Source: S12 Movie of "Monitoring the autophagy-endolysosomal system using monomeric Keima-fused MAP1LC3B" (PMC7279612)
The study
The authors made transgenic mice expressing mKeima-LC3B, a pH-sensitive, acid-stable fluorescent protein fused to the autophagosome marker LC3B, and test whether it can report on the autophagy-endolysosomal system in the animals and in mouse embryonic fibroblasts (MEFs) cultured from them.

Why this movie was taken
It is one of a series of live confocal recordings in which the medium is switched with or without chloroquine (CQ), a lysosomotropic drug. Here MEFs were kept in EBSS (starvation medium) for 60 min, then changed to DMEM (nutrient-rich) + 50 µM CQ. Single merged panel: green is mKeima excited at 458 nm (neutral pH), red is mKeima excited at 561 nm (acidic pH). Z-stack = 2, captured every 5 s according to the caption. The printed clock runs from 0 to 05:41 (min:s); the moment of the medium change on this clock is not stated. Scale bar 20 µm.

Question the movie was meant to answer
Does the balance of acidic and neutral mKeima-LC3B signal change after the switch to DMEM + CQ and, if so, how fast and where in the cell?

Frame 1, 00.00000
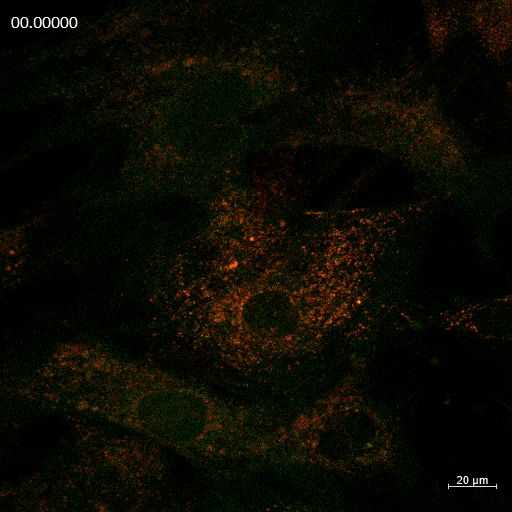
These fibroblasts are digesting parts of their own cytoplasm, and mKeima-LC3B reports where LC3B sits and how acidic that place is. Soluble LC3B stays in cytosol and nucleus at neutral pH. In starvation, loss of mTORC1 activity normally frees the ULK1 complex to start autophagosomes, and LC3B is joined to lipid on their membranes. After fusion with lysosomes acidified by the V-ATPase, the LC3B on the inner membrane enters the lumen. Keima resists degradation there, so 561-excited signal marks accumulated delivery as well as current pH.

Chloroquine should test that acidity: the weak base crosses membranes, is protonated and trapped in acidic lumens, raises their pH and draws in water. DMEM could push the same way, because in other MEFs amino acid starvation acidified lysosomes and refeeding raised their pH again within 30 min (PMC9385660). A shift toward 458 would therefore not by itself identify the drug.

The central fibroblast still has acidic compartments, as dense, mostly 561-excited puncta surround its nucleus and extend into the cytoplasm. A few puncta carry substantial 458-excited signal too, perhaps less acidic compartments or overlapping organelles. Nuclei hold weak, diffuse neutral signal, clearest in the lower-left neighbour, consistent with a soluble pool. The cells differ in reporter level and puncta. This looks like the starved baseline, though the clock does not establish whether chloroquine has arrived.

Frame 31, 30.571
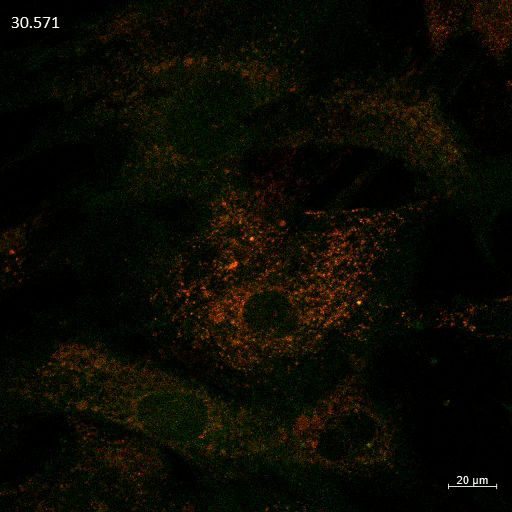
The lysosomal compartments remain acidic over these 30 s. The central fibroblast keeps its dense perinuclear field of mostly 561-excited mKeima-LC3B, with no shift toward 458-excited signal. Its brightest puncta, including the cluster above the nucleus and the mixed-signal punctum at the right of the field, barely move. Small puncta in the thin process to the right have rearranged, consistent with short-range organelle transport, probably along microtubules, although drift through focus could contribute.

In the lower-right neighbour, a rounded, 561-dominant body about 6 µm across sits beside the nucleus throughout and keeps its size and brightness. It may be a large autolysosome or a tight cluster of smaller ones; because it was already this large at the start, its size is not evidence of chloroquine swelling.

Keima itself responds to pH quickly, so this stability suggests that chloroquine either has not arrived or has not yet accumulated enough to overcome V-ATPase pumping and luminal buffering. The diffuse nuclear pool also shows no sustained rise.

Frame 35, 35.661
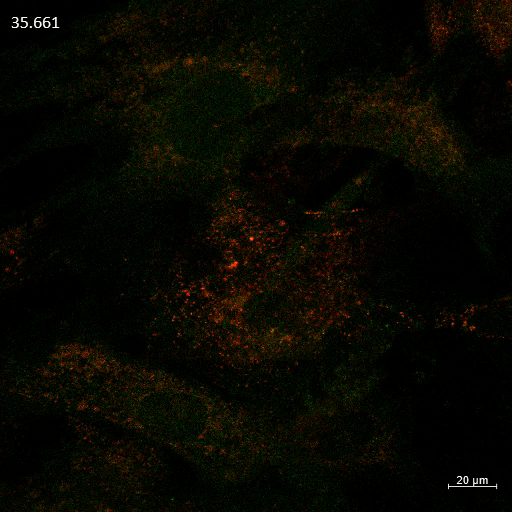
The acidic compartments have probably not been neutralised in these 5 s; instead, the optical section now seems to cut the cells at a different level. In the central fibroblast, many mKeima-LC3B puncta to the right of the nucleus dim and the nuclear edge blurs, while the cluster above the nucleus and the puncta in the thin right-hand process stay put and remain 561-dominant. The lower-right neighbour's nucleus and rounded body disappear together, and diffuse 458-excited signal, probably soluble LC3B in overlapping cytoplasm, appears nearby.

Chloroquine neutralisation should shift Keima excitation within the same puncta, from 561 toward 458. Here the mixed punctum at the right becomes weaker and mostly 561-excited, the opposite direction. Lysosome loss or degradation would not plausibly be this abrupt and patchy. Adding medium could have disturbed the focus or flexed the cells, which would make this a possible time of the switch, but that is a guess.

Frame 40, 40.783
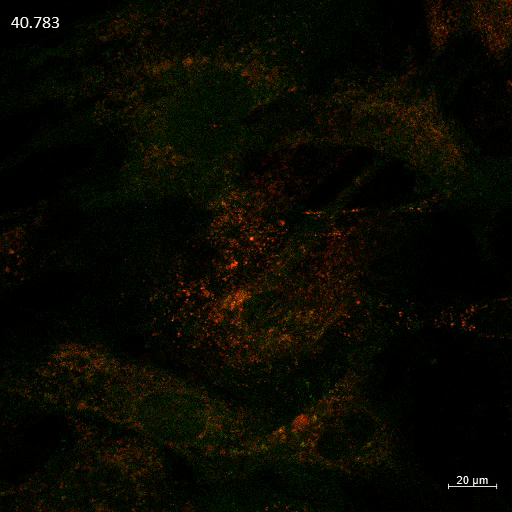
The lysosomal system still holds its acid, and the return of the lower-right neighbour's rounded body supports the focus-shift reading of the last note. The body reappears with the edge of its nucleus and is still 561-dominant, so its mKeima-LC3B is still in an acidic lumen. Organelles could hardly be destroyed and rebuilt in 5 s. Its size suggests a large autolysosome or a tight cluster of smaller ones.

Several smaller puncta beside it carry more 458-excited signal. They could be less acidic compartments, or autophagosomes overlapping lysosomes. Because they came into view with the whole region, they cannot be read as newly neutralised by chloroquine.

In the central fibroblast, a perinuclear patch left of the nucleus brightens in mainly 561-excited signal, while the bright cluster above it holds its place and colour balance. New autophagic delivery would probably not build such a patch this fast, so the change in optical section, perhaps with some lysosome clustering, explains it better.

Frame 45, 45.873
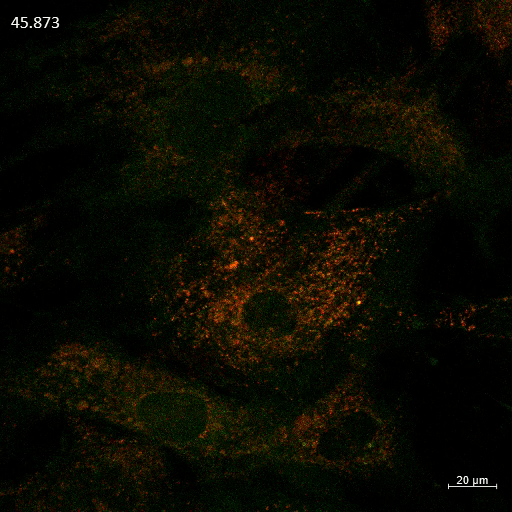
The central fibroblast's lysosomal network was not lost during the dim frames: the densely packed mKeima-LC3B puncta right of its nucleus return within 5 s, together with a sharp nuclear outline. Autophagy could not rebuild so many acidic compartments that fast, so the optical section has probably moved back toward its earlier level. The lower-right neighbour fits this, as its nucleus sharpens while the large rounded body fades but stays mostly 561-excited.

The mixed punctum at the cell's right edge is again bright in both excitations, so its weakening at 35.661 was more likely a focus effect than the change away from neutralisation I considered then. It may be a less acidic compartment, or an autophagosome touching a lysosome.

The compartments are as acidic as at the start. The cluster above the nucleus carries more 458-excited signal than in the two dim frames, but this only returns it to its balance of the first 30 s, as it does for the cell as a whole. There is no sign yet that chloroquine is buffering the lumens.

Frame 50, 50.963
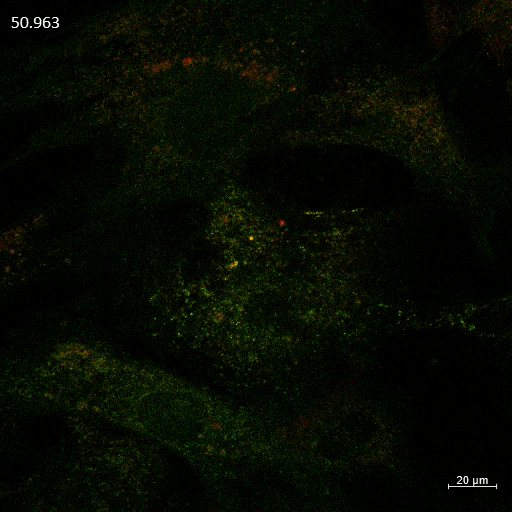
The lysosomal compartments are losing their acidity, most clearly in the central fibroblast, where mKeima-LC3B makes about 60% of its eventual shift from 561 to 458 excitation within one 5 s interval. Focus has moved too, blurring nuclear edges and dimming the lower-right neighbour, but it cannot explain why puncta that stay in place change excitation: those in the right-hand process become 458-dominant, while the cluster above the nucleus becomes mixed.

Both parts of the new medium could do this. Chloroquine binds protons in the lumens, but when the same authors switched EBSS to DMEM without it, the signal also moved toward 458, about 90% of the way in 8 s; chloroquine added without changing the base medium took about 25 to 40 s per cell. The speed therefore points to a large DMEM contribution. Diffuse nuclear signal loses its 561 share as well, so cytosolic pH, or light from lysosomes out of focus, may be involved.

The response is uneven. One punctum above the central nucleus and clusters in the upper-left cell remain 561-dominant, while lower cells are further along. A medium front, or line-by-line scanning during the change, could give part of that order; differences in luminal acidity or buffering could give the rest.

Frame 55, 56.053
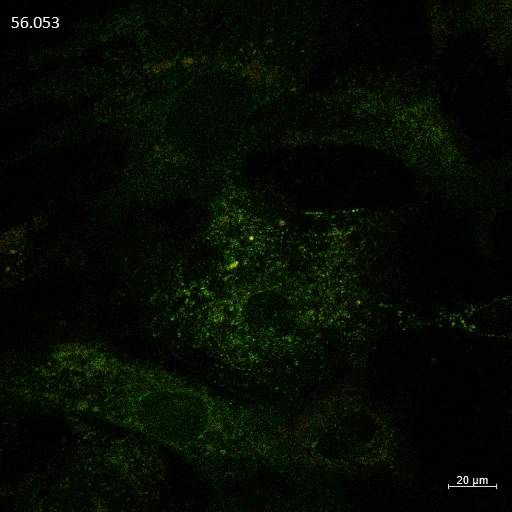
Neutralisation is now nearly complete in the central fibroblast and has reached compartments that lagged 5 s ago. The 561-dominant punctum above its nucleus dims and becomes mixed, and the nearby cluster shifts further toward 458. The upper-left cell's perinuclear clusters also lose most of their 561 excess, and the upper-right neighbour's turn mostly 458-excited. These laggards were therefore delayed rather than resistant, perhaps because they began more acidic, were better buffered or met chloroquine later.

The central nucleus is sharper again, yet the acidic signal does not return as it did at 45.873, so focus cannot explain the shift. mKeima-LC3B remains in discrete puncta, many in their previous places, and the nucleus stays dark. This fits protons being buffered inside largely intact compartments, rather than lysosomes rupturing and releasing the reporter. Swelling is not evident.

Residual 561 signal persists in the far-left cell and faintly in the lower-right neighbour, so cells still differ.

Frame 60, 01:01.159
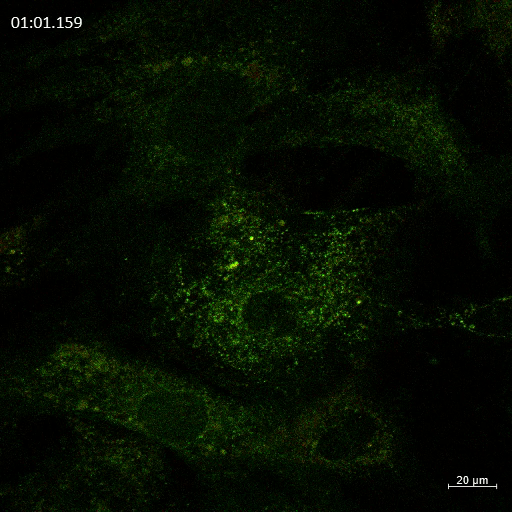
The lysosomal compartments are still losing acidity, but the large drop is over and what remains is a slower tail. In the central fibroblast, the cluster above the nucleus and the punctum at the right edge, both mixed at 56.053, move further toward 458 in place. Two clusters in the upper-left cell also lose their 561 excess, while one beside them keeps some, as does the far-left cell.

The central nucleus and the puncta right of it are sharp again, much as at 45.873, but those puncta are now 458-dominant. This near-repeat of the optical section is the best evidence so far that pH changed. The general brightening probably combines better focus with further neutralisation, so only the shift in excitation balance is informative.

The tail probably reflects chloroquine still accumulating against V-ATPase pumping. mKeima-LC3B remains punctate and the central nucleus dark, so there is still no sign of rupture, nor any clear swelling.

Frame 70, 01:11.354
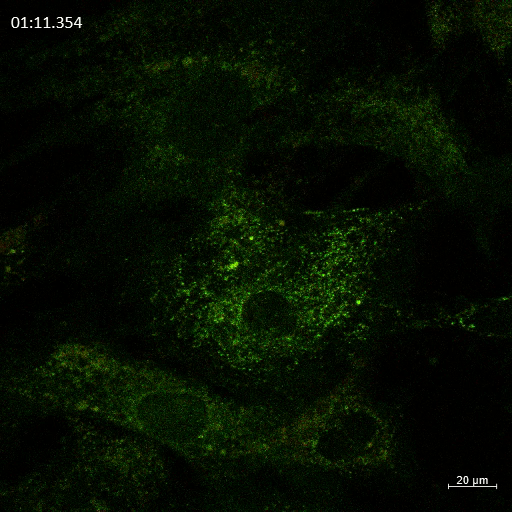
The central fibroblast's lysosomes are settling at a new, less acidic state, and V-ATPase pumping has not visibly restored their acidity about 20 s after the main drop. Its mKeima-LC3B puncta stay 458-dominant, and the cluster above the nucleus and the punctum at the cell's right edge lose a little more of their 561 share in place. The puncta right of the nucleus look brighter and denser, but the nuclear outline sharpens with them, so better focus explains this more simply than new autophagosomes.

The laggards are still catching up: the upper-left cell's last 561-rich cluster becomes mixed. The far-left cell, the cytoplasm around the lower-right nucleus and a patch in the lower-left cell keep some 561 signal. Those compartments may still hold some acid, since chloroquine probably accumulates unevenly between cells, though weak signal makes their balance less certain. Puncta remain discrete and show no clear swelling.

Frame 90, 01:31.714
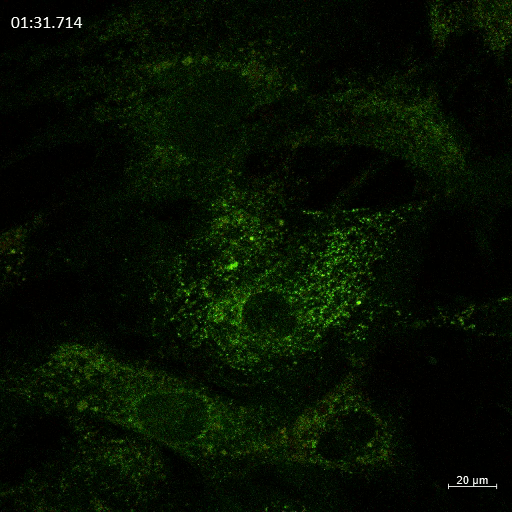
The central fibroblast's lysosomal system is reaching a raised-pH plateau, while some of its compartments and its slower neighbours still move toward the same state. Over 20 s most of its mKeima-LC3B puncta stay 458-dominant with little change, and the right-edge punctum keeps its balance. The cluster above the nucleus stays in place but still loses some of its remaining 561 share, so the tail has not quite ended there. Base entry, proton leak and V-ATPase pumping may be reaching a new balance, although Keima also becomes less responsive as pH approaches neutral, so a slow further rise could go unseen.

The lower-left cell's 561-rich patch fades toward 458, and the far-left cell loses a little of its 561 excess. Around the lower-right nucleus, the hazy mixed signal resolves into more distinct puncta, some still with a 561 share. Rising 458 signal could make these compartments stand out, but a small focus change could too. Their residual 561 signal suggests slower or less complete neutralisation.

Weaker puncta in the right-hand process probably reflect movement or focus. Reacidification, nuclear release and clear swelling are still not evident.

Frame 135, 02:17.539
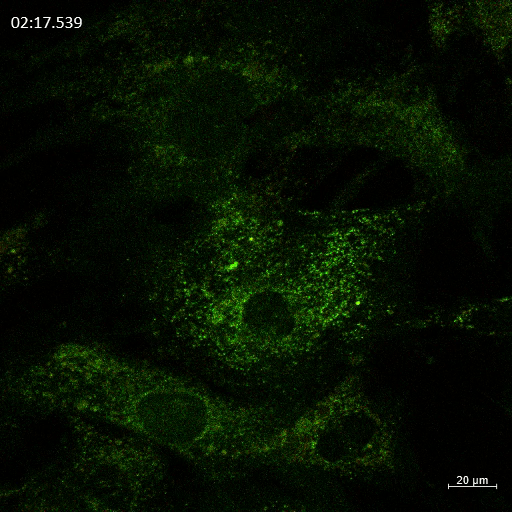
The central fibroblast's lysosomes stay at their raised pH for another 46 s, and V-ATPase pumping has not reversed the change. Restored nutrients would not be expected to: reactivated mTORC1 lowers V-ATPase assembly on lysosomes in other cells (PMC9385660), so DMEM would help hold the pH up alongside chloroquine. The mKeima-LC3B puncta remain 458-dominant, and the cluster above the nucleus keeps its place and balance. The right-edge punctum varies slightly in its 561 share without a lasting trend.

The slow change is in the lower-right neighbour, whose 561-rich patch beside the nucleus gradually becomes more mixed, while a few puncta there keep some 561 signal. Together with the far-left cell's remaining 561 share, this suggests slower or incomplete neutralisation, perhaps from differences in chloroquine uptake or luminal buffering.

Puncta in the right-hand process brighten again, which supports movement or focus as the cause of their earlier weakening. Sharper nuclear edges also point to a small focus change. The central nucleus stays dark and puncta remain discrete, with no clear swelling or sign of lysosomal rupture.

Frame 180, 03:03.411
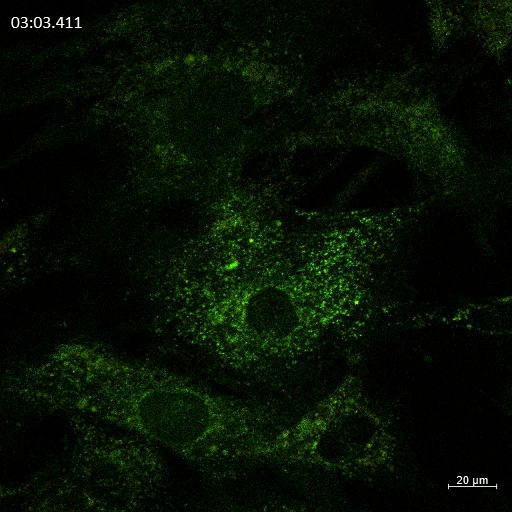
The lysosomes stay at raised pH for another 46 s, about two minutes after the main drop, so whatever buffers the lumens still outweighs V-ATPase pumping. In the central fibroblast, mKeima-LC3B puncta remain dense and 458-dominant, and neither the cluster above the nucleus nor the right-edge punctum regains a lasting 561 share.

The central cell has begun to deform. Its nucleus moves about a micrometre toward the right-edge punctum, which itself moves about 0.7 µm inward, while the cluster stays put and neighbouring cells hardly move. Opposed movements like these are not stage drift; gentle contraction or a change in cell shape is more likely.

The lower-right neighbour's puncta become more distinct beside its nucleus, several with more 458-excited signal. Its nuclear outline changes too, so focus may contribute. The far-left cell still keeps some 561 signal.

The DMEM has probably begun to reactivate mTORC1, but this signal cannot show whether autophagosome formation is falling: once lumens are no longer acidic, autophagosomes and old autolysosomes both appear as 458-excited puncta. The central nucleus stays dark, so there is still no sign of lysosomal rupture.

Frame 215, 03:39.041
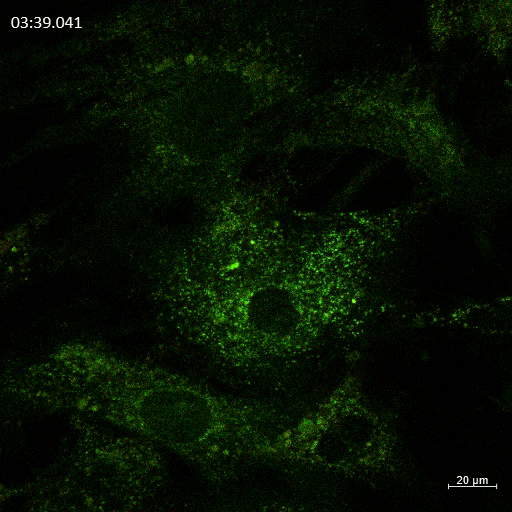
The fibroblasts' lysosomes remain in the raised-pH state for another 36 s, with no sign that V-ATPase pumping is bringing acidity back. In the central fibroblast, the mKeima-LC3B puncta and the cluster above the nucleus stay 458-dominant. The convergence that began in the last interval goes on: the right-edge punctum moves about a micrometre toward the nucleus while the nucleus moves nearly as far the other way, and the cluster barely moves. Organelles still move in a living, slowly deforming cell.

In the lower-right neighbour, the rounded body beside the nucleus is clear again and mostly 458-excited. It is probably the same body that was 561-dominant at 40.783, and at about 6.5 µm across it has kept its size. Its reporter has therefore changed excitation inside one lasting structure, without the growth expected if trapped chloroquine were drawing in much water. Whether it is one autolysosome or a tight cluster remains open. Puncta around it and in the far-left cell keep some 561 signal, so neutralisation remains uneven between cells.

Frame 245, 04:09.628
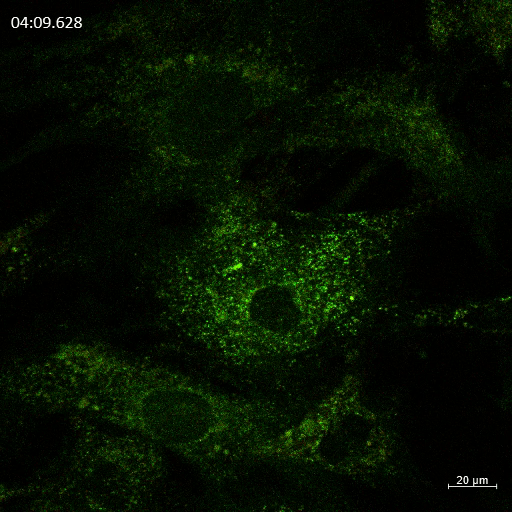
The central fibroblast's lysosomes stay at raised pH for another 30 s. Their mKeima-LC3B puncta keep their 458-excited balance, about three minutes after the main drop, so V-ATPase pumping has not visibly reacidified them.

The rounded body in the lower-right neighbour holds its size at about 6 µm and becomes less distinct as the nearby nuclear edge blurs, so a change in focus explains its appearance and swelling remains unsupported. Puncta around it, like those in the far-left cell, still keep some 561 signal, so neutralisation there remains slow or incomplete.

The central cell continues to deform slowly: its nucleus and the cluster above it each shift about a micrometre toward the right-edge punctum, which moves inward by slightly more, while puncta in the right-hand process shift less. This is probably gentle actomyosin contraction carrying organelles along, though a small tilt or focus change could contribute. The nucleus stays dark, still without signs of lysosomal rupture.

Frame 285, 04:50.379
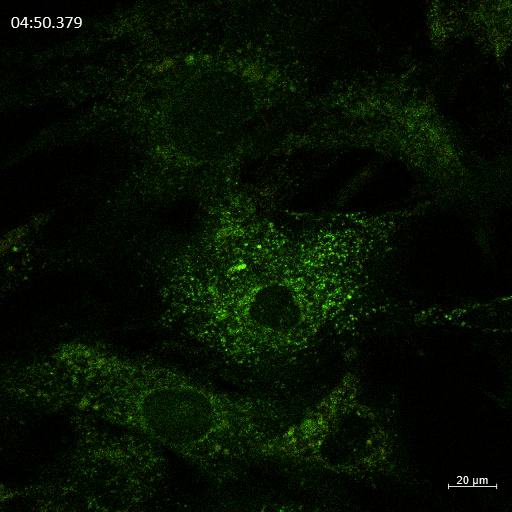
The central fibroblast's lysosomes remain at raised pH for another 41 s, almost four minutes after the main drop. Its mKeima-LC3B puncta stay 458-dominant, with no lasting return of 561 signal. Trapped chloroquine and restored nutrients could both hold the pH up against V-ATPase pumping, and this record cannot divide the effect between them.

The cell keeps deforming. The cluster above the nucleus and the nearby bright punctum move about two micrometres toward the right-edge punctum, which itself moves roughly a micrometre inward, while the nucleus now hardly moves. Gradual, converging movement on both sides fits slow cytoplasmic contraction better than stage drift, although microtubule transport could contribute. The cluster also looks more compact, perhaps because its organelles rearranged or turned relative to the optical section.

The lower-right neighbour's rounded body has not clearly grown, which still argues against swelling. Some 561 signal persists around it and in the far-left cell. The central nucleus stays dark and the puncta discrete, again giving no sign of lysosomal rupture.

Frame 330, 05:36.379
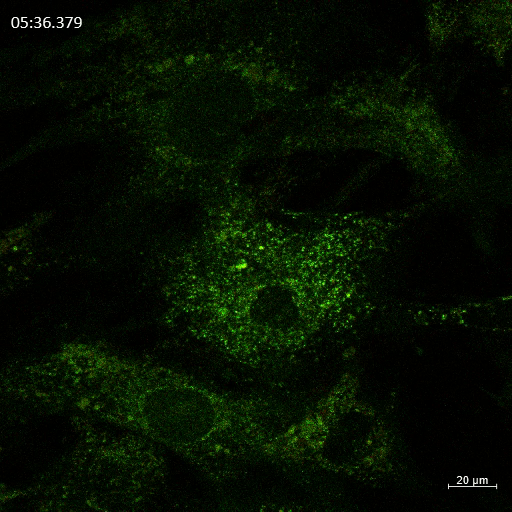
The fibroblasts' lysosomes end the record still less acidic, more than four and a half minutes after the main drop. In the central cell, mKeima-LC3B puncta stay 458-dominant, probably because trapped chloroquine, with help from the nutrient medium, offsets V-ATPase pumping. Some 561 signal persists in the far-left cell and around the lower-right nucleus, so neutralisation never became uniform.

The central cell's deformation has nearly stopped: the cluster above the nucleus and the right-edge punctum each move less than a micrometre. The cluster looks shorter, probably from regrouping or turning of its organelles. Puncta in the right-hand process rearrange, consistent with continued transport or small focus changes. The lower-right rounded body blurs into its surroundings, so its edge can no longer be followed.

Overall, acidity fell mainly within 5 to 10 s, inside existing puncta, followed by a slower tail that differed between cells. The authors' EBSS-to-DMEM switch without chloroquine gives an equally fast fall, and chloroquine alone a slower one, so both probably acted here. The true delay stays unknown because the switch time is not marked.

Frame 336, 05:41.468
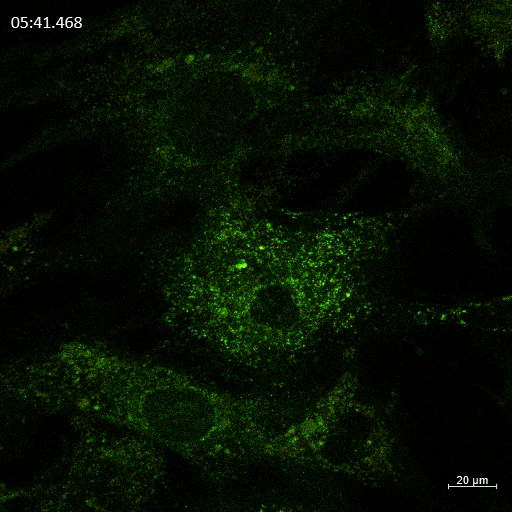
The fibroblasts' lysosomes did not visibly change over these last 5 s, so the record closes on the raised-pH plateau. In the central cell, mKeima-LC3B puncta stay 458-dominant, and the cluster above the nucleus and the right-edge punctum keep their place and balance. The far-left cell and the cytoplasm beside the lower-right nucleus still hold some 561 signal. The neighbours' nuclear edges soften together, and fine puncta near the central nucleus and in the right-hand process rearrange, which a small focus change with some organelle movement explains.

The main acidity drop took about as long as this interval, so the stillness here underlines how abrupt it was. The plateau probably reflects chloroquine trapping balanced against V-ATPase pumping. Without a pH calibration, it shows that acidity fell, not that the lumens reached neutrality, so "neutralised" in my earlier notes should be read as "less acidic".

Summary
Autophagosomes carry LC3B on their membranes into lysosomes that the V-ATPase keeps acidic. Keima survives there, and its preferred excitation (561 or 458 nm) reports luminal pH. From 0 to about 46 s the fibroblasts hold acidic compartments, and mKeima-LC3B puncta are mostly 561-dominant with a steady balance despite focus changes. Between 45.873 and 50.963 s the central cell's puncta make about 60% of their shift toward 458 in place, and by 56 s about 85%. The rest follows as a tail until about 01:40, slower in some compartments and neighbours. From then to 05:41 the central cell stays on a less acidic plateau. Chloroquine, a weak base trapped in acidic lumens, and the return to DMEM probably both contribute. The signal stays in discrete puncta and the central nucleus stays dark, so there is no sign of gross lysosomal rupture. A rounded body of about 6.5 µm in the lower-right neighbour shifts excitation without swelling measurably while its edge can be followed. Some 561 signal persists in the far-left cell and beside the lower-right nucleus.

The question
The balance shifts from 561 toward 458, mainly within 5 to 10 s, with a slower tail. Frames 45.873, 50.963 and 56.053 show the drop; 01:01.159 shows it best, because a similar optical section has the opposite balance; 05:41.468 shows that it lasts. It occurs within existing puncta, perinuclear and peripheral, including the right-hand process. At 50.963 lower cells are ahead of upper ones, which may reflect the medium front or line-by-line scanning; no starting site within a cell is visible.

The authors' other recordings help with the cause. In the same field of cells, EBSS exchanged for fresh EBSS (S2) gives the same dimming of the central and lower-right cells with no lasting shift, so handling and focus are excluded, and the similar dimming at 35.661 suggests that the exchange was already under way. EBSS to DMEM without chloroquine (S4) shifts the signal about 90% of the way in 8 s, in puncta, diffuse cytoplasm and nuclei. Chloroquine in an unchanged base medium (S13, S10) takes about 25 to 40 s per cell. Each change is therefore sufficient, and the fast drop here resembles the DMEM switch more than the drug alone, although mixing may differ between recordings. The shares of drug and medium cannot be separated from this movie. The exact delay is unknown, and no pH calibration shows how near neutral the lumens became.

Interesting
The speed points to the medium as well as the drug. In other MEFs refeeding raises lysosomal pH through mTORC1 and V-ATPase assembly, but that was measured at 30 min (PMC9385660), so seconds may need another route. Here, too, diffuse nuclear signal loses 561 share along with the puncta. Cytosolic pH or out-of-focus lysosomes could explain this; my confidence in the shift is high and in its cause low. DMEM and DMEM + chloroquine exchanges at matched external pH, with a cytosolic Keima, would test it.

Neighbouring cells and compartments lose acidity unequally, and some 561 signal remains at the end, most clearly in the far-left cell. I am fairly sure of the difference, but not of its cause; chloroquine uptake, buffering or V-ATPase activity could vary. Single-organelle 561/458 ratios with pH calibration, with and without bafilomycin, would test this.

Before the drop, few puncta in the central cell are 458-dominant, so most detectable mKeima-LC3B there may lie in acidic compartments, with autophagosomes rare or short-lived. My confidence is moderate, as dim autophagosomes and focus could mislead. A lysosomal marker and a lipidation-deficient LC3B would test it.

Between about 02:17 and 04:50 the central cell's nucleus and puncta converge by 3 to 5 µm in all, suggesting contraction. I am fairly sure of the deformation, but not of a drug or nutrient effect. Actin imaging, myosin inhibition and medium-only exchange would test it.

